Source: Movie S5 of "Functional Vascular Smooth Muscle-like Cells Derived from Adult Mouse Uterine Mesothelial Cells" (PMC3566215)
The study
The authors detach mesothelial cells from the surface of adult mouse (OF1) uterine cords with trypsin, culture them in a smooth muscle differentiation medium (10% serum, EGF, hydrocortisone), and test whether they take on molecular and functional features of vascular smooth muscle cells.

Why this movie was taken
It is one of a series in which different vasoactive agonists are added to the cultures; here the agonist is 10 µM angiotensin II. Cells grown for 15 days in the medium were aggregated into spheroids (about 200-300 µm), then pooled and left 24 h to spread partly on the dish into a multilayered culture. Single panel, phase contrast, no fluorescent marker, inverted microscope, working area at about 37°C. According to the methods, one image was taken every 20 s for 20 min and the agonist was added after 5 min of recording; the addition is not marked in the two frames seen. Printed clock runs from 0 to 20 min. Scale bar 200 µm.

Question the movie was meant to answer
Does the culture change shape or move after angiotensin II is added, and if so, when, where and how much?

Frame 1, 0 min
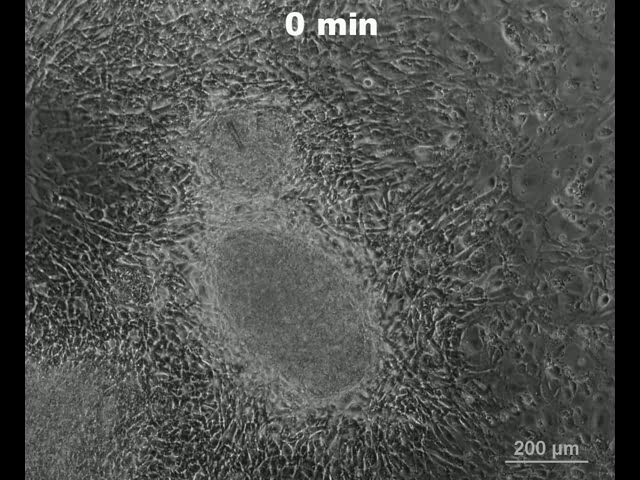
These former mesothelial cells, from the lining of the mouse uterine cord, have been pushed toward a smooth muscle fate and regrouped into a small contractile-tissue model. Two spheroids sit near the centre as dense mounds, too thick to resolve single cells. The larger is about 350 by 500 µm, beyond the usual 200-300 µm, so it has probably flattened or fused with a neighbour, and a bridge of packed cells joins it to the smaller one. Part of a third thick mass lies at the culture's edge. Spindle-shaped cells crowd around them, many pointing outward, as expected of cells that crawled out during the 24 h of spreading; farther out the layer thins to flat, scattered cells with a few rounded ones.

In vascular smooth muscle, angiotensin II acts mainly through AT1 receptors and Gq, releasing stored calcium so that myosin light chain kinase activates myosin, while RhoA/ROCK sustains the force. If these cells have built that pathway, the linked sheet should shorten within minutes, pulling neighbours through their junctions and matrix against their adhesions to the dish.

At 0 min no agonist is present, so this attached, spread state is the baseline; one still frame cannot reveal resting tension or spontaneous movement.

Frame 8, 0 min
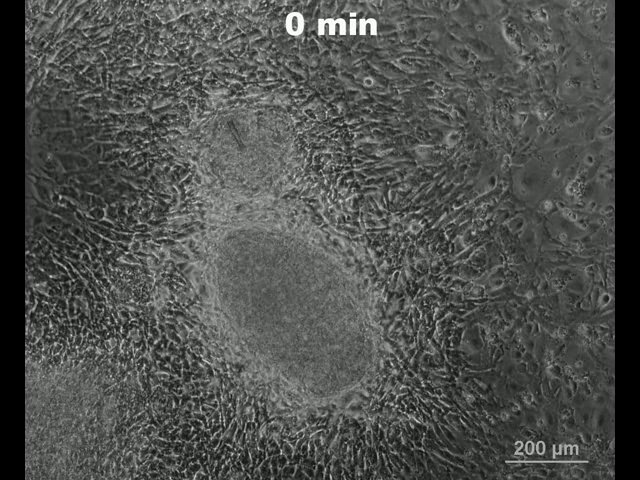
The culture holds its shape: before angiotensin II arrives, neither the two joined spheroids nor the spindle cells around them visibly shorten, spread or shift. The larger mound keeps its outline, the bridge to the smaller one stays the same width, and individual cells in the outgrowth stay in place beside the same neighbours. Only a few small round bodies change over the thin outer layer, probably loose cells or debris drifting in the medium rather than attached cells contracting.

This suggests that any pull from actomyosin is balanced by adhesions to the dish, with no spontaneous contraction large enough to see here. It does not show that the cells are relaxed, because steady resting tension would look just as still. The clock still reads 0 min, so this is only a short stretch of baseline and says nothing yet about the response to the agonist.

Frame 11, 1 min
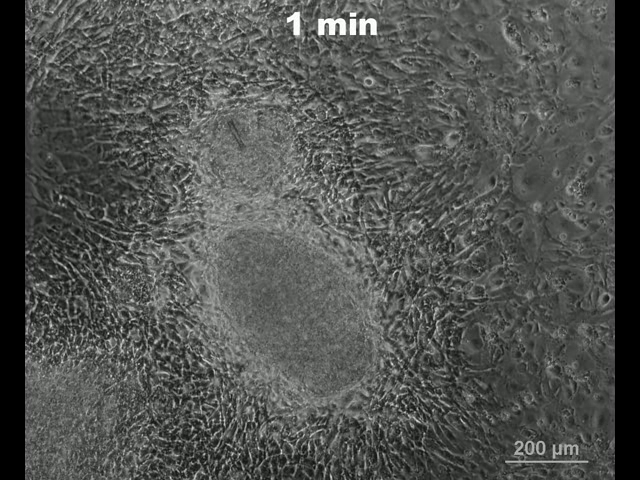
The culture keeps its resting shape through the first minute, still about four minutes before angiotensin II is due. Both spheroids, the bridge between them and the spindle cells of the outgrowth hold their outlines and positions, so no spontaneous shortening or wave of contraction is visible. The attached cells probably carry a steady actomyosin tension that their adhesions to the dish balance, with myosin activity neither rising nor falling enough to move the sheet.

The one clear mover is a small, bright rounded body over the thin outer layer, which travels about 25 µm toward the spheroids while the flat cells and granular clusters beside it stay put. That is far faster than attached mesenchymal cells usually crawl, and no neighbour is dragged along, so it is most likely a loose or dying cell drifting in the medium. It supports the earlier reading of such bodies as unattached and should not be counted as contraction.

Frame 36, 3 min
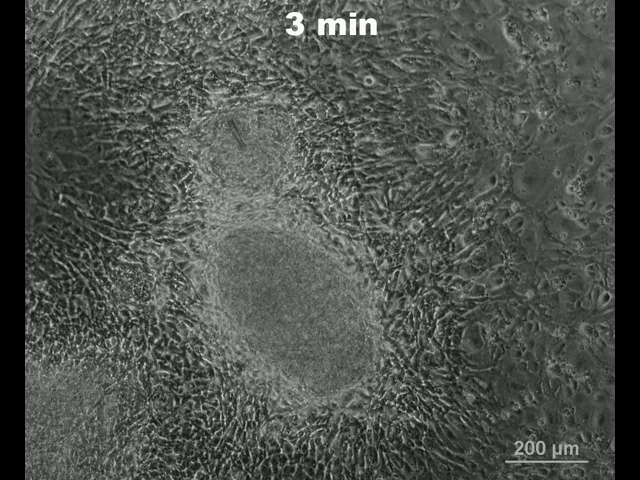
The culture still rests in force balance, with about two minutes left before angiotensin II is due. The two spheroids, the bridge joining them and the spindle cells of the outgrowth show no clear shortening or displacement, and the flat outer cells keep the same neighbours. Roughly three minutes of stability argue against large spontaneous contractions on this time scale, though slow tone or calcium activity without shortening would not show in phase contrast.

The same rounded body over the thin layer travels another 50-60 µm or so toward the spheroids, moving steadily at first, then slowing almost to a stop near the edge of the crowded outgrowth. The attached cells beneath it do not follow, so the sheet is not carrying it. It is probably a loose or dying cell moved by medium flow that has now touched down or caught on the cells below, or the flow itself may have died away.

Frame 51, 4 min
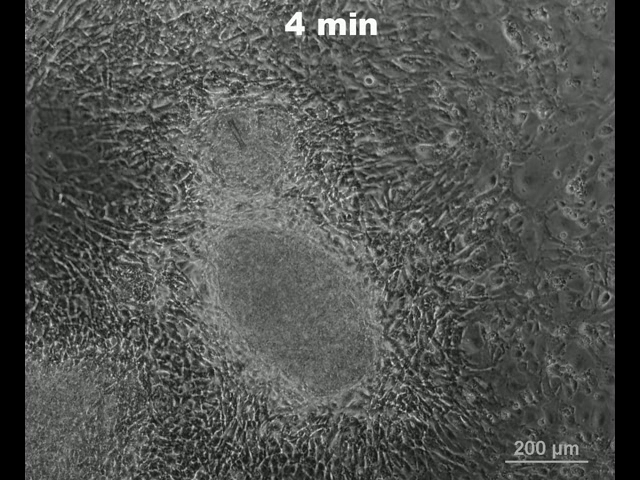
The culture stays in its resting force balance through the fourth minute, the last stretch before angiotensin II is due at about 5 min. The two joined spheroids keep their outlines and the bridge between them keeps its width. Between the larger spheroid and the third mass, where any pull between the two would show, the packed spindle cells hold the same spacing and neighbours. No contraction, relaxation or directed movement is visible.

The rounded body that had slowed near the edge of the crowded outgrowth makes no further clear advance, which fits a loose cell that has settled or caught there, although weaker medium flow would look the same.

About four minutes of stillness make a useful control: a coordinated shortening soon after addition would stand out from this baseline. It does not reveal whether the cells have working AT1 receptors or a contractile response in reserve.

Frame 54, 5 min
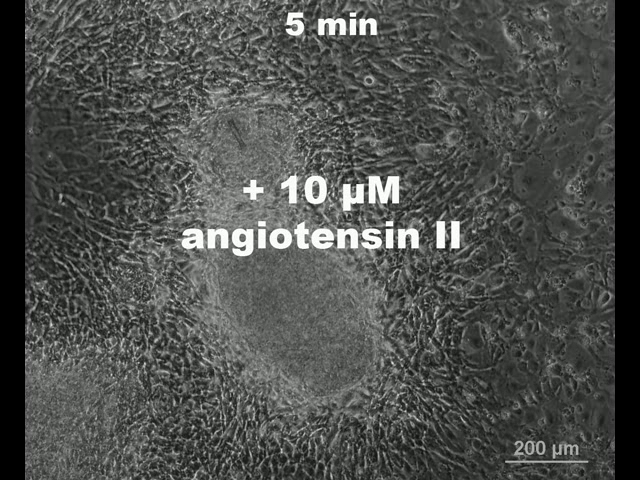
The culture meets angiotensin II while still in its resting force balance: the caption marks the 10 µM addition at 5 min, and the attached cells have not measurably shortened. The visible edges of both spheroids, the spindle cells beside them and the flat outer cells stay within about 0.2 µm of where they were 20 s earlier. The caption hides most of the bridge and the top of the larger spheroid, so a small change there could be missed.

Several small round bodies that were absent 20 s ago now sit over the thin outer layer. They are probably loose cells or debris carried in as the addition stirs the medium, which suggests that fluid is reaching this part of the dish.

This is not yet a failure to respond. The peptide must still mix and reach the cells, probably later in the thick mounds than in the thin layer. In vascular smooth muscle, AT1 receptors then raise calcium within seconds, but myosin phosphorylation and shortening against adhesions take longer, from tens of seconds to minutes. Early signalling could already be under way, since phase contrast would not show it.

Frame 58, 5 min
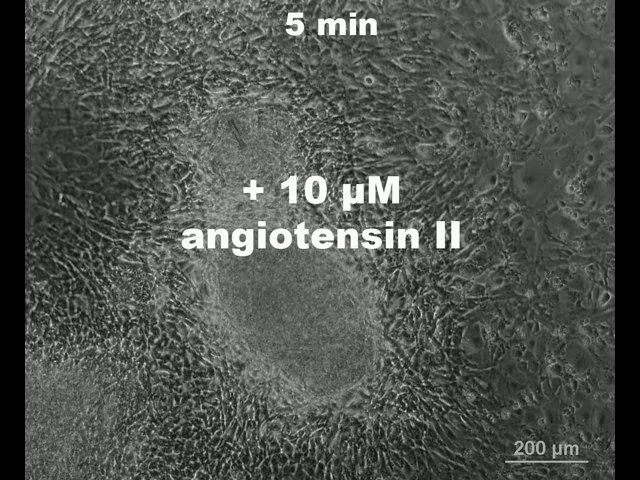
The sheet may just be starting to pull, about 20 s after angiotensin II was marked as added, though the movement is too small to see without measuring it. Spindle cells bordering the third mass have moved about 0.3 µm toward it, and those on the far side of the larger mound from the bridge about 0.2 µm toward that mound, while the same groups moved 0.1 µm or less in the minute before addition. Opposite directions beside different mounds are hard to explain by the dish or stage shifting.

A delay this short would fit the fast arm of AT1 signalling known from vascular smooth muscle, in which calcium release lets myosin light chain kinase activate myosin within tens of seconds. The image also changes slightly in brightness and contrast when the peptide is added, so a focus change could mimic part of so small a shift.

The loose bodies that appeared with the addition keep drifting over the thin layer, so the medium was disturbed without tearing or displacing the attached cells.

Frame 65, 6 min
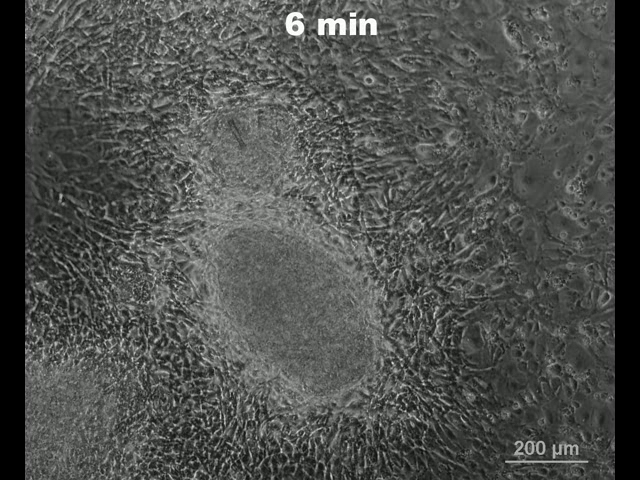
The culture is now contracting weakly, about one minute after angiotensin II was marked as added. Spindle cells bordering the third mass have moved about 0.8 µm toward it, cells on the far side of the larger mound about 0.5 µm toward that mound, and the larger mound's bridge-side margin about 0.7 µm toward the bridge. The pull is converging on several mounds at once, and it has grown steadily over 40 s rather than appearing in one step, so it fits cell shortening better than a jolt or a change of focus. In a sister culture of the same study given endothelin-1 after its receptors were blocked, most local movement a minute after addition stayed below about 0.2 µm.

This onset suggests that AT1 receptors are present and coupled to myosin, probably through calcium and myosin light chain kinase, although neither is reported here. The shortening is tiny because firm adhesions probably hold most of the sheet. The bridge is again visible as a continuous, untorn band of elongated cells.

In the thin outer layer, near the field's edge, a rounded cell has begun to elongate, possibly in division.

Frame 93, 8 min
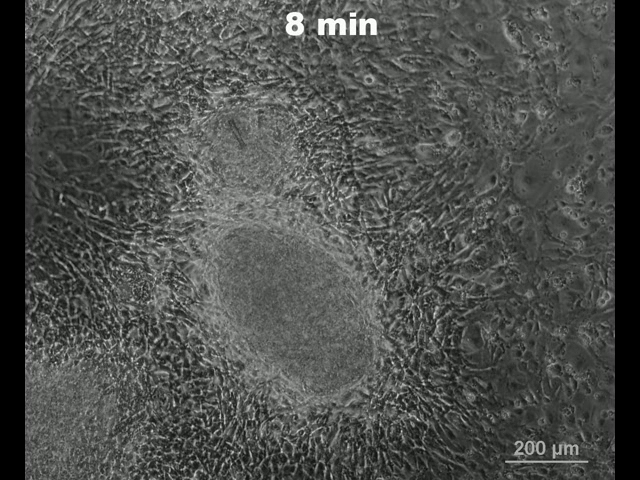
The contraction keeps building about three and a half minutes after angiotensin II was marked as added. Spindle cells beside the third mass have now moved about 1.5 µm toward it, cells on the far side of the larger mound about 1.1 µm toward that mound, and the spindle sheet flanking the smaller spheroid about 1 µm toward the spheroid. The larger mound's bridge-side margin has moved about 1.2 µm toward the bridge. Nothing rounds up or tears, and the cells keep their neighbours, so the tissue is tightening as a connected sheet.

Shortening over minutes, rather than in one twitch, suggests that force is working slowly against adhesions and elastic neighbours. In vascular smooth muscle the calcium peak comes within seconds, while RhoA/ROCK slows myosin dephosphorylation and keeps force rising; that division of labour is only inferred here.

Meanwhile the rounded cell in the thin outer layer has pinched in the middle, from about 7 min, into two similar lobes. This is almost certainly cytokinesis, so at least one cell is still cycling rather than fully quiescent.

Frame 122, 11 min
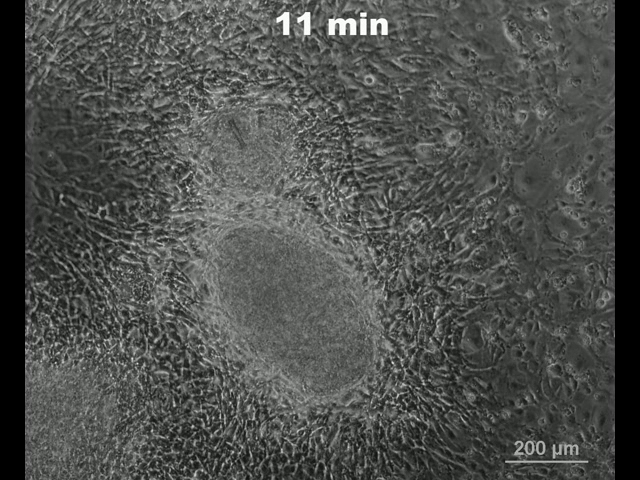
The contraction has reached a plateau about six minutes after angiotensin II was marked as added: inward movement stopped growing at about 10-11 min on the clock. Spindle cells beside the third mass have moved about 1.7 µm toward it, the sheet flanking the smaller spheroid about 1.5 µm toward the spheroid, cells beyond the larger mound about 1.3 µm toward that mound, and its bridge-side margin about 1.4 µm toward the bridge. No part of the sheet moves more than about 3 µm.

The pattern shows where force and resistance lie. The crowded collars beside the smaller spheroid and at the bridge's end shorten by roughly 1-2%, while the larger mound's core and parts of the outlying sheet are stretched by about 1%. The dense collars therefore probably generate most of the pull, with softer or better anchored tissue giving way around them.

A plateau would be expected once myosin force balances adhesions and stretched neighbours, or as AT1 receptors start to desensitize. In the thin layer, the divided cell has become two round daughters lying side by side.

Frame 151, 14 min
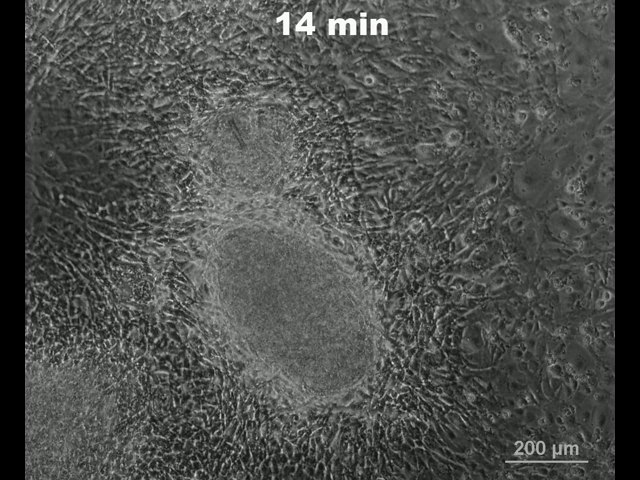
The culture is beginning to relax about nine minutes after angiotensin II was marked as added, having lost about a tenth of its peak inward movement. Cells beyond the larger mound have slipped back from about 1.3 to 1.0 µm, and those beside the third mass slightly, while the sheet flanking the smaller spheroid still holds about 1.5 µm. Recoil toward the starting positions is what stretched adhesions and neighbours should produce as myosin force falls.

Dose is unlikely to be limiting: AT1 receptors bind angiotensin II with nanomolar affinity, so 10 µM should be near saturating even if diluted. A response that fades while agonist is probably still present fits AT1 desensitization, which high agonist concentrations favour (PMC11171751); peptide breakdown is another possibility, and receptor state is not reported here.

The small size could reflect few coupled receptors or firm adhesion. Sister cultures of the same study moved several times farther with endothelin-1, vasopressin, oxytocin or potassium chloride, so the contractile machinery itself is probably not the limit, although those mounds looked larger and thicker. The two daughter cells in the thin layer stay side by side.

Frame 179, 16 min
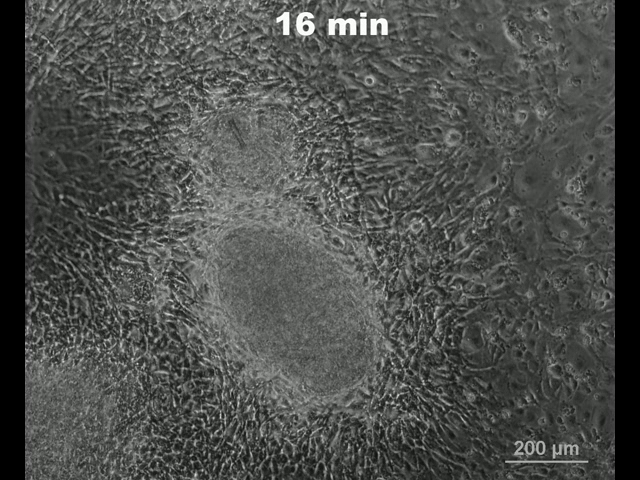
The culture goes on relaxing, slowly and unevenly, about eleven and a half minutes after angiotensin II was marked as added. Cells beyond the larger mound have given back most of their inward movement, now about 0.5 µm from a peak near 1.3 µm, and those beside the third mass hold about 1.2 of 1.7 µm. The spindle sheet flanking the smaller spheroid still keeps about 1.4 µm. Overall about four fifths of the peak pull remains.

The slow recoil suggests that force is being withdrawn gradually rather than switched off. In vascular smooth muscle, RhoA/ROCK sustains tone after calcium falls, and AT1 receptors desensitize and internalize over minutes; either would give a fading, incomplete tone like this one. Regions that stay shortened may retain more active myosin, or their cells may have settled onto new adhesions.

Over the thin layer a loose ring-shaped body drifts at roughly 20 µm per minute past attached cells that do not follow it, so the medium still moves gently. The two daughter cells are losing their bright rims, as cells usually do when they flatten again after division.

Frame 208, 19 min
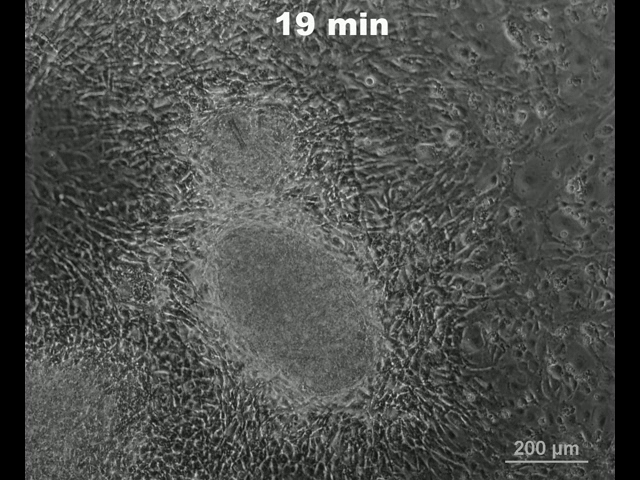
The culture has partly relaxed about 14 minutes after angiotensin II was marked as added, keeping about two thirds of its peak inward movement. Cells beyond the larger mound are back at their starting positions, so that region has relaxed fully, and those beside the third mass keep about half. The sheet flanking the smaller spheroid still sits about 1.0-1.3 µm toward it, and the larger mound's bridge-side margin about 1.0 µm toward the bridge.

Peptidases could be degrading angiotensin II by now, but from 10 µM that would probably leave plenty for AT1 receptors, so desensitization explains the decline more easily. A weak, fading response does not rule out a smooth muscle identity: in the mouse aorta only the infrarenal segment contracts to angiotensin II, and loss of AT1b receptors diminishes that response (PMC3485205). These cells may likewise carry few AT1b receptors, which calcium imaging and receptor measurements could test.

In the thin layer the loose ring-shaped body has slipped past the two daughter cells, which stay put and look flatter and darker than when they separated, so they are attached and respreading.

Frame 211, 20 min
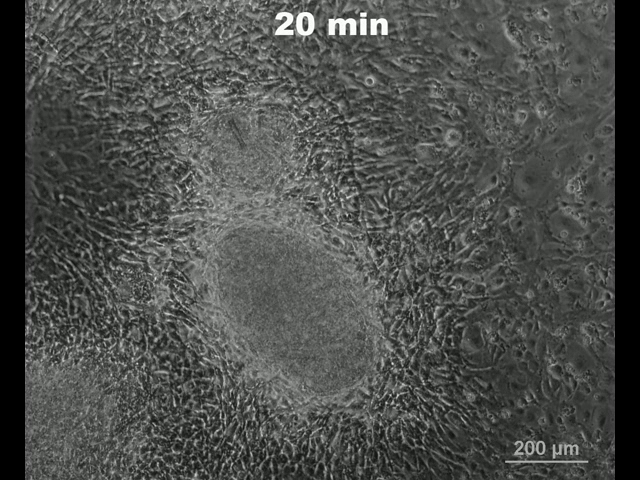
The culture ends the recording partly relaxed, about 15 minutes after angiotensin II was marked as added, with about two thirds of its peak inward movement remaining and little change over the last minute. Cells beyond the larger mound have returned to their starting positions, while those beside the smaller spheroid and the third mass stay about 1 µm inward.

For the movie's question, the cells did contract, but weakly: the pull began within about 20-40 s of addition, converged on the mounds and the bridge, peaked 5-6 min after addition at about 1.5 µm and at most 3 µm, and then faded. It is too small to notice by eye without comparing positions closely.

The simplest reading is that coupled AT1 receptors are few and desensitize, so they drive real but small and fading shortening of an attached sheet. Sister cultures given endothelin-1, vasopressin, oxytocin or potassium chloride moved several times farther, which points to the angiotensin pathway rather than to actomyosin, although those mounds looked larger and thicker. A receptor blocker such as losartan, or a vehicle addition, would test whether AT1 receptors cause the movement.

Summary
Former mesothelial cells, driven toward a smooth muscle fate, form thick mounds joined by a bridge and surrounded by spindle cells that thin into flat, scattered cells. In vascular smooth muscle, angiotensin II acts through AT1 receptors, calcium and RhoA/ROCK to activate myosin; here, shortening must also overcome the cells' adhesions to the dish. From 0 to 5 min, before the peptide, the sheet keeps its shape, apart from a whole-field drift of about 5 µm that dies away, and a loose rounded body drifts and settles. Within about 20-40 s of the 10 µM addition at 5 min, spindle cells begin to pull toward the mounds. The pull grows for 5-6 min, plateaus at about 10-11 min on the clock, and then relaxes slowly, with about two thirds of the peak movement left at 20 min. Meanwhile a rounded cell in the thin layer divides, and several loose bodies drift past after the addition without carrying attached cells.

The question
The culture does contract after angiotensin II, but weakly. Cells beside the third mass, the smaller spheroid and the larger mound move about 1.3-1.7 µm inward, at most 3 µm, and the larger mound's bridge-side margin moves about 1.4 µm toward the bridge. The same regions deformed by no more than about 0.3 µm in the 5 min before. The gradual rise, the opposite directions beside different mounds and the later recoil argue against stage movement or a single focus step, though a small part of the earliest shift could be focus. In a sister culture given endothelin-1 after its receptors were blocked, most local movement stayed below about 0.3 µm in the first four minutes after addition. Sister cultures given endothelin-1, vasopressin, oxytocin or potassium chloride moved several times farther, so weak angiotensin signalling limits the response more plausibly than absent contractile machinery, although those mounds looked larger and thicker. No receptor blocker was used here, so AT1 dependence is inferred.

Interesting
First, the crowded collars beside the smaller spheroid and at the bridge's end shorten by roughly 1-2%, while the larger mound's core stretches by about 1%. Cells around the larger mound lie along its rim, so collar and bridge may act as a tension-bearing band that pulls on a softer core. I am fairly confident of the movement and less so of the mechanics; laser cutting with phospho-myosin staining would test it.

Second, relaxation is uneven: cells beyond the larger mound return fully by 19 min, while those beside the smaller spheroid keep about 1 µm. Receptors may desensitize at different rates, or some cells may have re-anchored in their shortened state. My confidence is moderate for the difference and low for its cause; calcium imaging with peptide washout would help.

Third, in the thin outer layer a rounded cell elongates at 6 min, pinches from about 7 min and is two round daughters by 9 min, which darken and flatten by 20 min. I am confident that this is cell division, so some cells still cycle after 15 days in differentiation medium. Staining for a cycling marker with smooth muscle myosin would show whether dividing cells are the less differentiated ones.

